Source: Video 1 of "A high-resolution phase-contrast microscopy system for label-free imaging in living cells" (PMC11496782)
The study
The authors adjust a commercial apodized phase-contrast (APC) microscope, a form of phase contrast designed to reduce the bright halos around objects, and test it for viewing structures inside unstained living cells. To find out what different organelles look like in APC, they image them together with fluorescent organelle markers.

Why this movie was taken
It is the mitochondrial marker case. It shows an area of a living, uninfected Vero cell (African green monkey kidney line) stably expressing AcGFP1-Mito, a green fluorescent marker of mitochondria. Left panel: APC (grey, transmitted 546 nm light, background-subtracted). Middle: AcGFP1-Mito (green, deconvolved). Right: merge. The APC and fluorescence images of each pair were taken about 0.4 to 0.5 s apart, with a 100× oil objective at 37°C and 5% CO2. Frames are 3 s apart over 1 min 45 s; the clock at upper left is minutes:seconds. Scale bar 20 µm.

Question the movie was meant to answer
What, if anything, in the APC image corresponds to the mitochondrial marker signal, what does it look like, and how does it behave over time?

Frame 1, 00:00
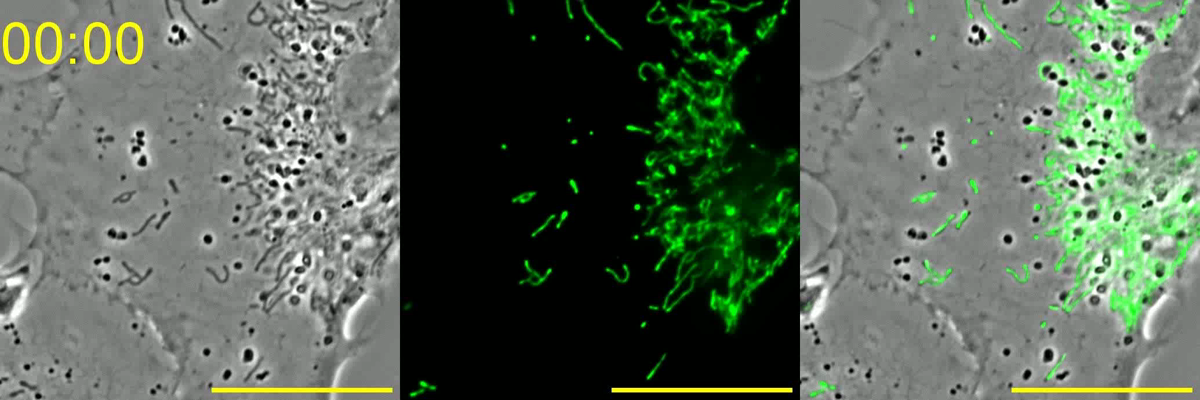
In this Vero cell, mitochondria form a crowded network on one side, probably around the nucleus, and scattered individuals lie in the thin, flat cytoplasm beyond. Mitochondria are double-membraned organelles that make ATP. In mammalian cells they are known to travel mainly along microtubules, pulled by kinesin and dynein, and to be remodelled by fusion and fission. AcGFP1-Mito is imported through a targeting sequence and marks their interior; APC instead senses refractive index, which protein-rich mitochondria raise above that of the surrounding cytosol. The experiment asks whether the unlabelled view identifies the same organelles and can follow their behaviour.

The sparse periphery already gives a clear match: a U-shaped mitochondrion, a branched one and several short rods each coincide with a thin, dark grey thread in APC. The round, much darker granules among them mostly lack the marker, so they are another compartment, probably lipid droplets or lysosomes. In the thick central region, overlapping organelles make one-to-one matching harder.

The mitochondrial population is mixed, with long tubules, rods, a small loop and a few dots, so it is not uniformly fragmented. Some dots could be tubules seen end-on. Movement, fusion and fission cannot be judged from a single frame.

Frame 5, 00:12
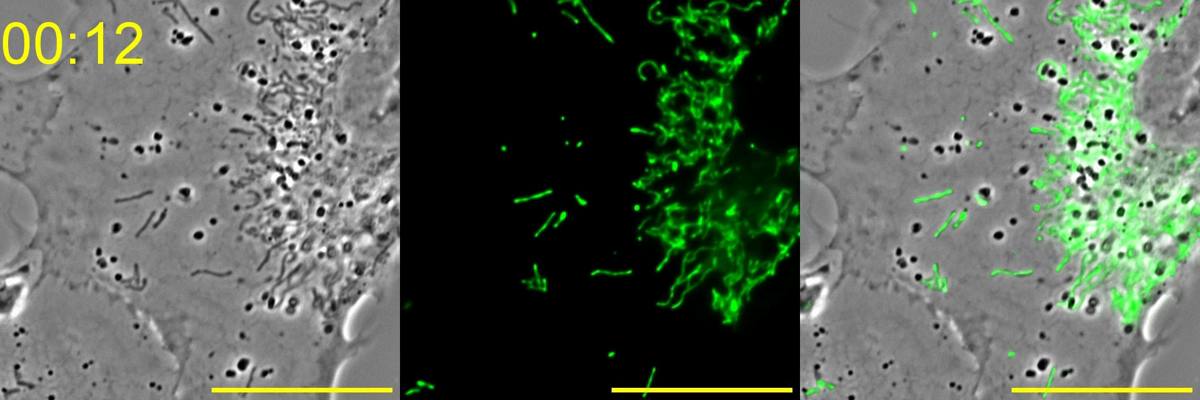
Individual mitochondria are bending and moving within seconds, and the APC threads change with them. The U-shaped mitochondrion opens into an arc by 00:06 and is nearly straight by 00:12. Its contour length stays about the same, so it has unbent rather than grown. The small loop opens into a rod, passing through a stage with a side bulge at 00:06, so it was probably a folded tubule. Pulling by motors and elastic recoil could both straighten them. Both threads change to the same shapes in APC, which strengthens the match.

A dot-like mitochondrion travels about 5 µm away from the network, fastest between 00:03 and 00:06 at nearly 1 µm/s, a speed typical of motors on microtubules. A short rod meets the tip of a long tubule around 00:06 and stays there. This could be fusion, or just contact.

The marker-poor dark granules also move: one cluster rearranges, and one granule arrives beside a short mitochondrion that is reorienting, possibly nudging it.

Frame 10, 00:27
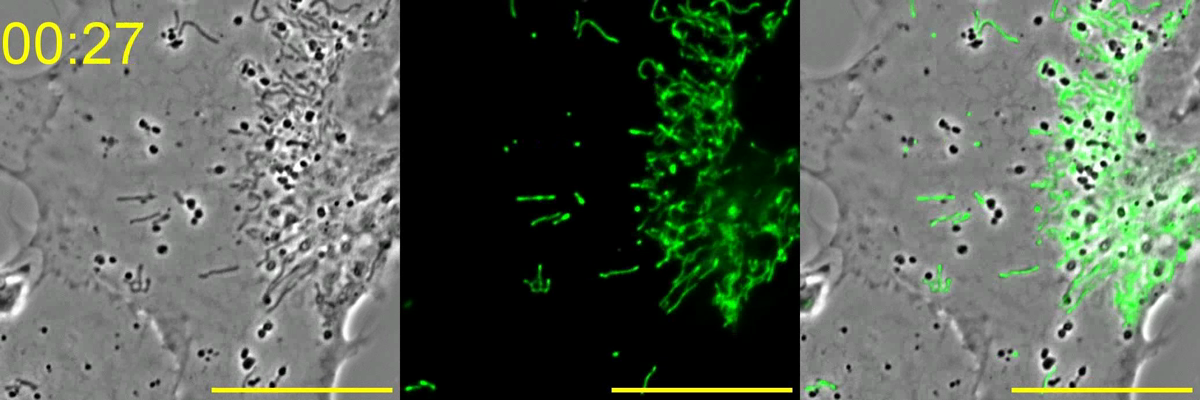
Most mitochondria in the thin cytoplasm change shape here, but one travels far. A mitochondrial dot leaves its neighbour around 00:12 and runs about 6 µm outward by 00:27, up to 0.7 µm/s, slowing as it nears another dot; this fits kinesin transport along a microtubule. The two adjacent rods swing from steep to nearly parallel with their longer neighbour, mostly by 00:21, and come to lie overlapped. Their outlines touch, but nothing shows matrix mixing, so fusion is unproven.

The long tubule at the upper edge stays fairly straight until about 00:21, then buckles into a hook whose end meets a separate short mitochondrion beside the granule cluster. Compression or pulling along microtubules probably drives this. APC threads follow these shape changes. At 00:24 one isolated mitochondrion's thread and marker separate slightly, as expected if it moved during the half-second between exposures.

Marker-poor granules are more mobile: several regroup near the short rod, and two others come to lie beside a stationary mitochondrial dot without acquiring its signal. The short rod keeps its place and tilt as the granules shift around it, which weakens my earlier suggestion of nudging.

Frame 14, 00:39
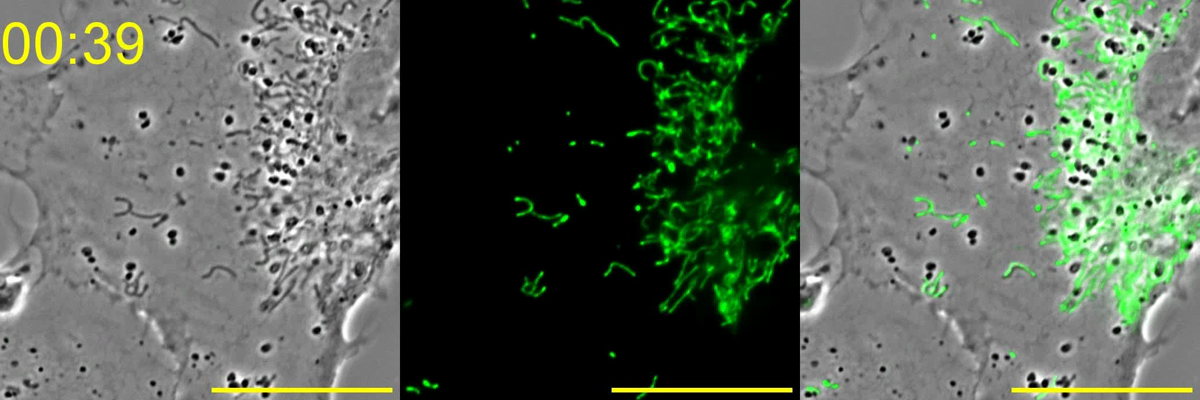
Mitochondria in the thin cytoplasm are now coming into contact and coiling, while another moves outward along what is probably a microtubule. The long rod that had opened from the small loop stays straight until 00:30, curls by 00:33, and by 00:36 its hooked end reaches the overlapped pair. By 00:39 it is folded into a V whose bend lies against the outer end of the longer pair member, giving a Y-like junction, also visible as joined threads in APC. This could be fusion, but crossing or tethering would look the same, and matrix mixing is hard to judge with one marker. The former U-shaped mitochondrion, isolated nearer the network, buckles into an arc by 00:39. Both bends probably reflect forces from motors or moving microtubules.

A short mitochondrion appears just outside the network at 00:33, runs almost 3 µm outward by 00:36, then stops near a stationary dot. Its burst and pause fit motor transport followed by detachment or docking.

The marker-poor granules beside the short rod separate by 00:33, apparently one toward the network and others away along a different path, each at a little over 1 µm/s. The rod only rocks slightly, as if anchored.

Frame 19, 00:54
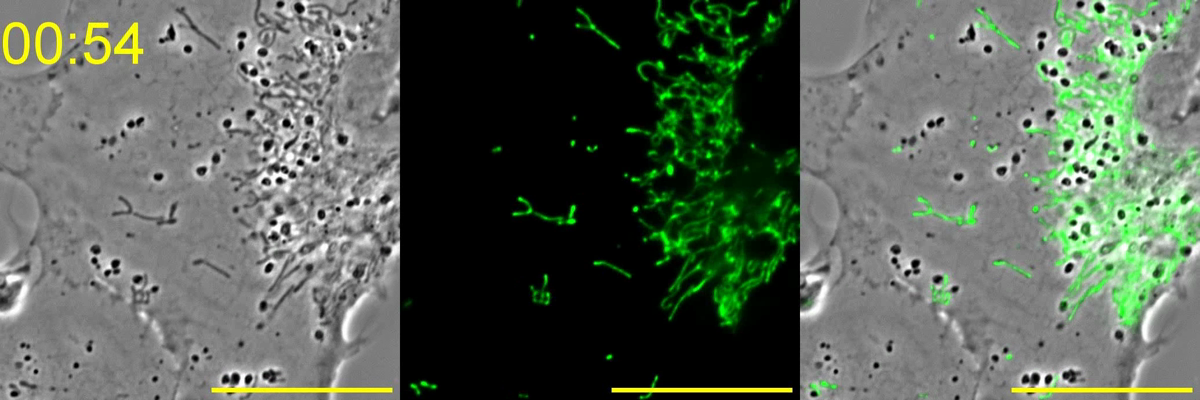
Mitochondria in the thin cytoplasm are assembling into a longer chain. The short rod I called anchored is mobile after all: it pivots almost in place until 00:45, swings toward the end of the overlapped pair, touches it around 00:51 and stays. Its APC thread joins the same chain. The Y-like junction at the other end has persisted since 00:39, favouring attachment over chance crossing. The marker dips at this join, and APC shows a narrow break there, so tethering may hold the partners; fusion remains unproven.

The isolated arc keeps flexing, then springs nearly straight between 00:51 and 00:54, without obvious lengthening. Sudden release of a bending force, such as motor detachment, could explain this. The long upper tubule's hook becomes a short fork by 00:54; the extra arm could be its folded end or the short neighbour it had touched.

Two mitochondrial dots meet by 00:51, then move about 1.5 µm outward together in the last 3 s, consistent with shared motor transport of a docked or fused pair. Marker-poor granules travel several micrometres to gather near the branched mitochondrion, yet remain unlabelled, so proximity does not change their identity.

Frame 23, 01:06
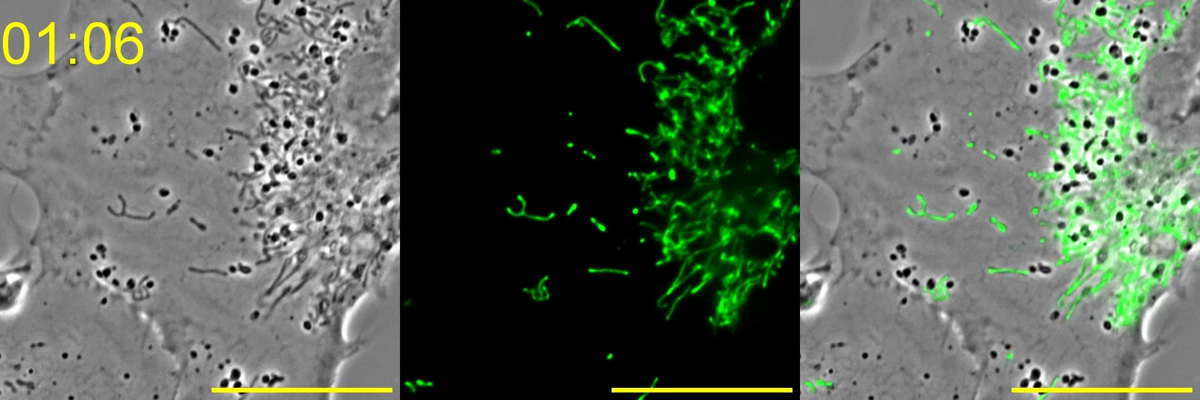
The mitochondrial chain comes apart, so the end contacts that had built it were at least partly transient. By 00:57 the short, brighter member of the overlapped pair slips out from the chain's inner end and runs about 4 µm toward the network by 01:00, then stalls. Its APC thread trails its marker at 00:57, as expected for inward travel between exposures. Dynein probably pulled it. It was a separate rod before the overlap and leaves with about its old length and its brighter marker, so separation of neighbours explains this better than fission, and matrix mixing during the overlap is not evident. The rod that had joined the chain at 00:51 stays nearby but gains a clear gap. The Y-like junction persists while its arms flex, so it is the firmer attachment.

The isolated rod arches again, buckles into an S at 01:00, then straightens and swings level by 01:06. Marker-poor granules have moved out from the network; one overlaps the rod at 01:03 and backs to its end by 01:06, still unlabelled. Rod and granules end up in line, perhaps sharing a microtubule, so granule traffic could contribute to this bending.

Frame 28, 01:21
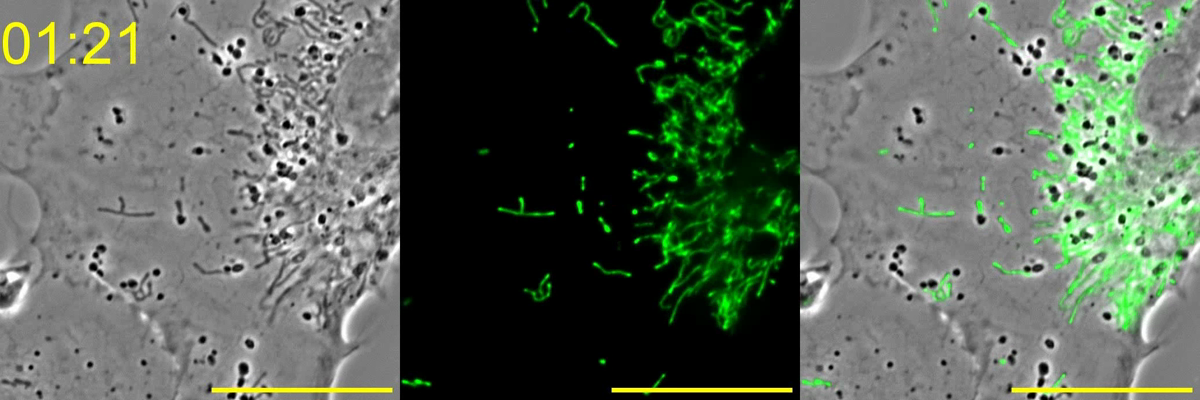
Small organelles are converging along what is probably one shared microtubule. The short rod beside the Y-shaped mitochondrion lies flatter at 01:09, is still clearly tilted at 01:15, and swings through upright by 01:18. In that same 3 s, a smaller mitochondrion nearer the upper edge runs about 3 µm toward it, while a marker-poor granule jumps about 4 µm to the rod's opposite end. Their speeds, about 1 to 1.4 µm/s, fit motor transport. The timing allows the granule or a shared, moving track to have turned the rod, though neither is shown. The three then stay in line; the granule, still lacking the marker, sits at the rod's tip, which could reflect a shared track or docking. APC shows all three, but AcGFP1-Mito separates mitochondria from granule.

The Y-shaped mitochondrion's long arms flex, then straighten into a T by 01:21, with the side branch still attached. A junction surviving these changes for some 40 s makes chance crossing unlikely, though fusion and strong tethering both remain possible.

The isolated rod keeps buckling while its inner end stays near the granules, consistent with repeated local pushing or pulling there.

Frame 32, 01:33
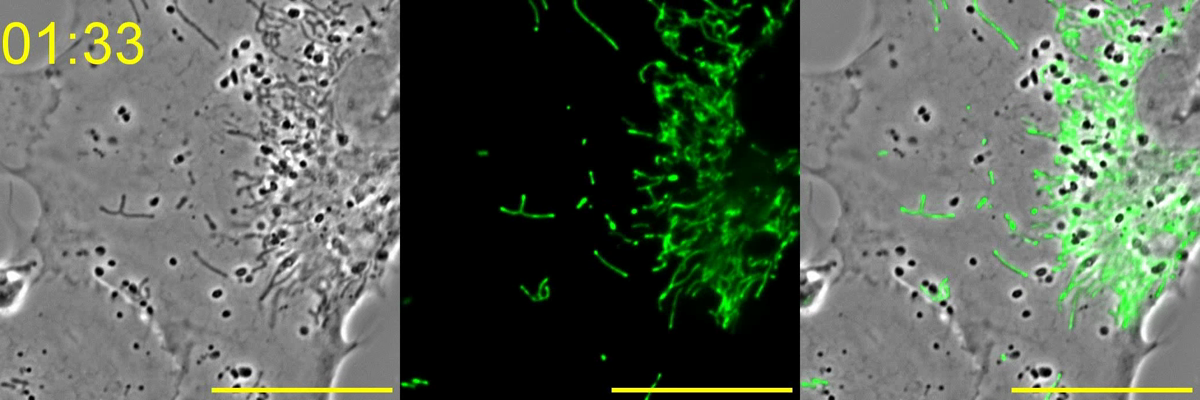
The line of organelles beside the Y-shaped mitochondrion breaks up, so the rod–granule contact was transient. The marker-poor granule stays at the rod's tip until 01:27, then moves about 3 µm outward by 01:33 while the rod tilts away. They can evidently move independently, whether or not they shared a track.

The isolated mitochondrion folds into an L at 01:24, then relaxes nearly straight by 01:30. Its inner end stays beside the granules until then and is clear of them by 01:33. Local force from granule traffic remains possible, but this straightening began before they parted. The long upper tubule's hook opens out by 01:27, but its end then lies outside the imaged area, so a folded end and a departing neighbour cannot be told apart.

At the network's edge, a thin tubule extends 1.5–2 µm toward the cytoplasm by 01:30; by 01:33 its outer part lies beyond a clear gap. Motor pulling followed by fission could explain this, but so could overlapping mitochondria separating. Farther along the edge, a second faint, short mitochondrion also emerges. The Y-junction persists as its arms flex, still leaving fusion or firm tethering.

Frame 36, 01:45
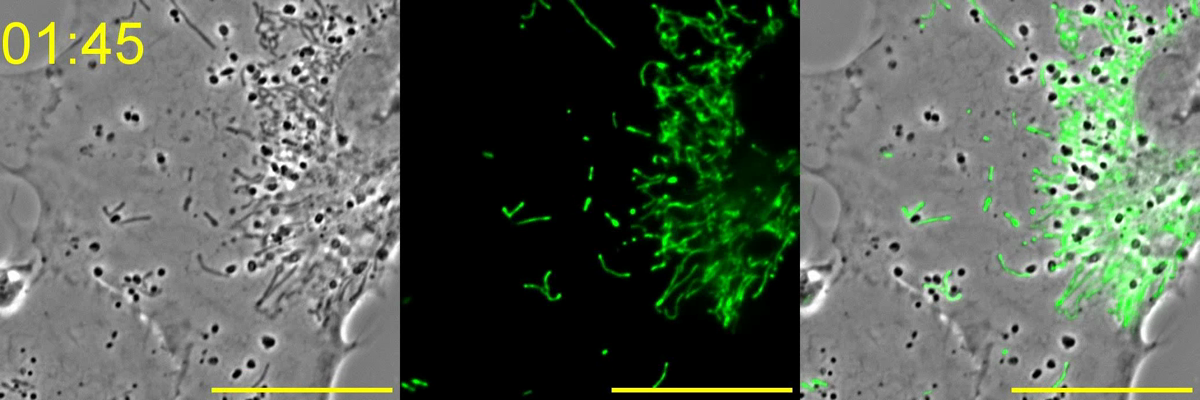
Mitochondria are still bending, making contacts and parting at the end of the movie. Just outside the network's edge, the detached fragment and a nearby faint rod line up by 01:39 as one hooked thread almost 5 µm long, which APC also shows; by 01:42 it is a shorter, brighter rod with about the same total marker. It therefore shortened or folded, rather than being drawn back into the network; joining or overlap of the two pieces could both explain the hook. Lower on the edge, a straight tubule curls by 01:39, meets its neighbour and forms a lasting loop; fusion or contact could explain this.

The isolated mitochondrion bends by 01:39, before a marker-poor granule reaches its inner end at 01:42, so granule contact is not needed to start bending.

The granule that left the short rod lies along the Y-junction's long arm by 01:36, and runs about 3 µm to the junction between 01:42 and 01:45. The junction now opens: the long arm lies free, while the side branch and other arm stay joined as a V. These two pieces match the original partners in length and share of marker, favouring release of a tethered contact, though fission at the join would also fit.

APC's thin dark threads follow peripheral mitochondria throughout, while the granules remain unlabelled.

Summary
In this Vero cell, mitochondria form a crowded network, probably around the nucleus, with short individuals scattered through the thin cytoplasm. Over 1 min 45 s the network keeps its place while its edge and the scattered mitochondria bend, fold, make contacts and occasionally travel. A U-shaped mitochondrion straightens by 00:12 without obvious growth and stays isolated, bending and straightening to the end. A second mitochondrion opens from a small loop into a rod, then folds and joins an overlapped pair in a Y by 00:39. A short rod extends this group into a chain by 00:54. The chain partly breaks by 01:06, when the pair's brighter member runs inward, unchanged in length and signal. The Y flexes but persists until about 01:42, then opens by 01:45 into pieces matching its original partners. Runs of about 1.5–6 µm, at up to about 1 µm/s and broken by pauses, fit kinesin and dynein transport along microtubules, though neither motors nor tracks are labelled. Forces from the same system probably bend mitochondria. Marker-poor granules share this space and often move faster, but never visibly acquire the marker. No fusion or fission is proven.

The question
Clearly answered in the thin cytoplasm, partly in the network. AcGFP1-Mito corresponds to thin, dark grey threads and short rods in APC, including branched, curved and straight mitochondria (00:00, 00:27, 00:54, 01:21, 01:45). The threads follow the marker as mitochondria unbend (00:00–00:12), chain together (00:54), form a T (01:21) and part (01:45). Small offsets, as at 00:57, fit movement between exposures. The round, darker granules are mostly marker-poor, so darkness alone does not identify mitochondria; in the study's companion movies, similar granules are labelled by LTG or LD II, so they probably include lysosomes and lipid droplets. Tiny marker dots are less certain in APC, and overlap in the thick region prevents one-to-one matching. APC shows contacts but cannot establish membrane or matrix continuity.

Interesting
1. The isolated mitochondrion, the former U, keeps a contour near 5 µm while it repeatedly buckles and springs straight (00:39–01:45), often with granules near its inner end. This could reflect opposing motors, moving microtubules or granule traffic. The bending is certain, its cause is not; it began before granule contact at 01:39. Image labelled microtubules and granules faster, then perturb kinesin, dynein or microtubules.

2. The Y-junction survives about a minute of flexing, then opens as a granule arrives (01:42–01:45), restoring two pieces with the partners' original lengths and roughly 60:40 share of marker. Tether release fits best; fission at the join is possible, and elsewhere contiguous mitochondria can couple electrically without mixing matrix (PMC3981180). Confidence is high for opening, moderate for tethering, low for a granule role. Photoactivate matrix GFP in one arm to test continuity, and label outer membrane, Drp1 and lysosomes.

3. A thin tubule reaches out from the network's edge by 01:30 and its outer part lies detached by 01:33. That fragment and a nearby rod then look like one hook at 01:39 and one shorter, brighter rod at 01:42. KIF5B extends and retracts thin mitochondrial tubules in Cos-7 cells (PMC7478960), so motor pulling is plausible here. Confidence is moderate for the sequence, as overlap could mimic joining, and low for the mechanism. Faster imaging with labelled microtubules, outer membrane and KIF5B depletion would test it.

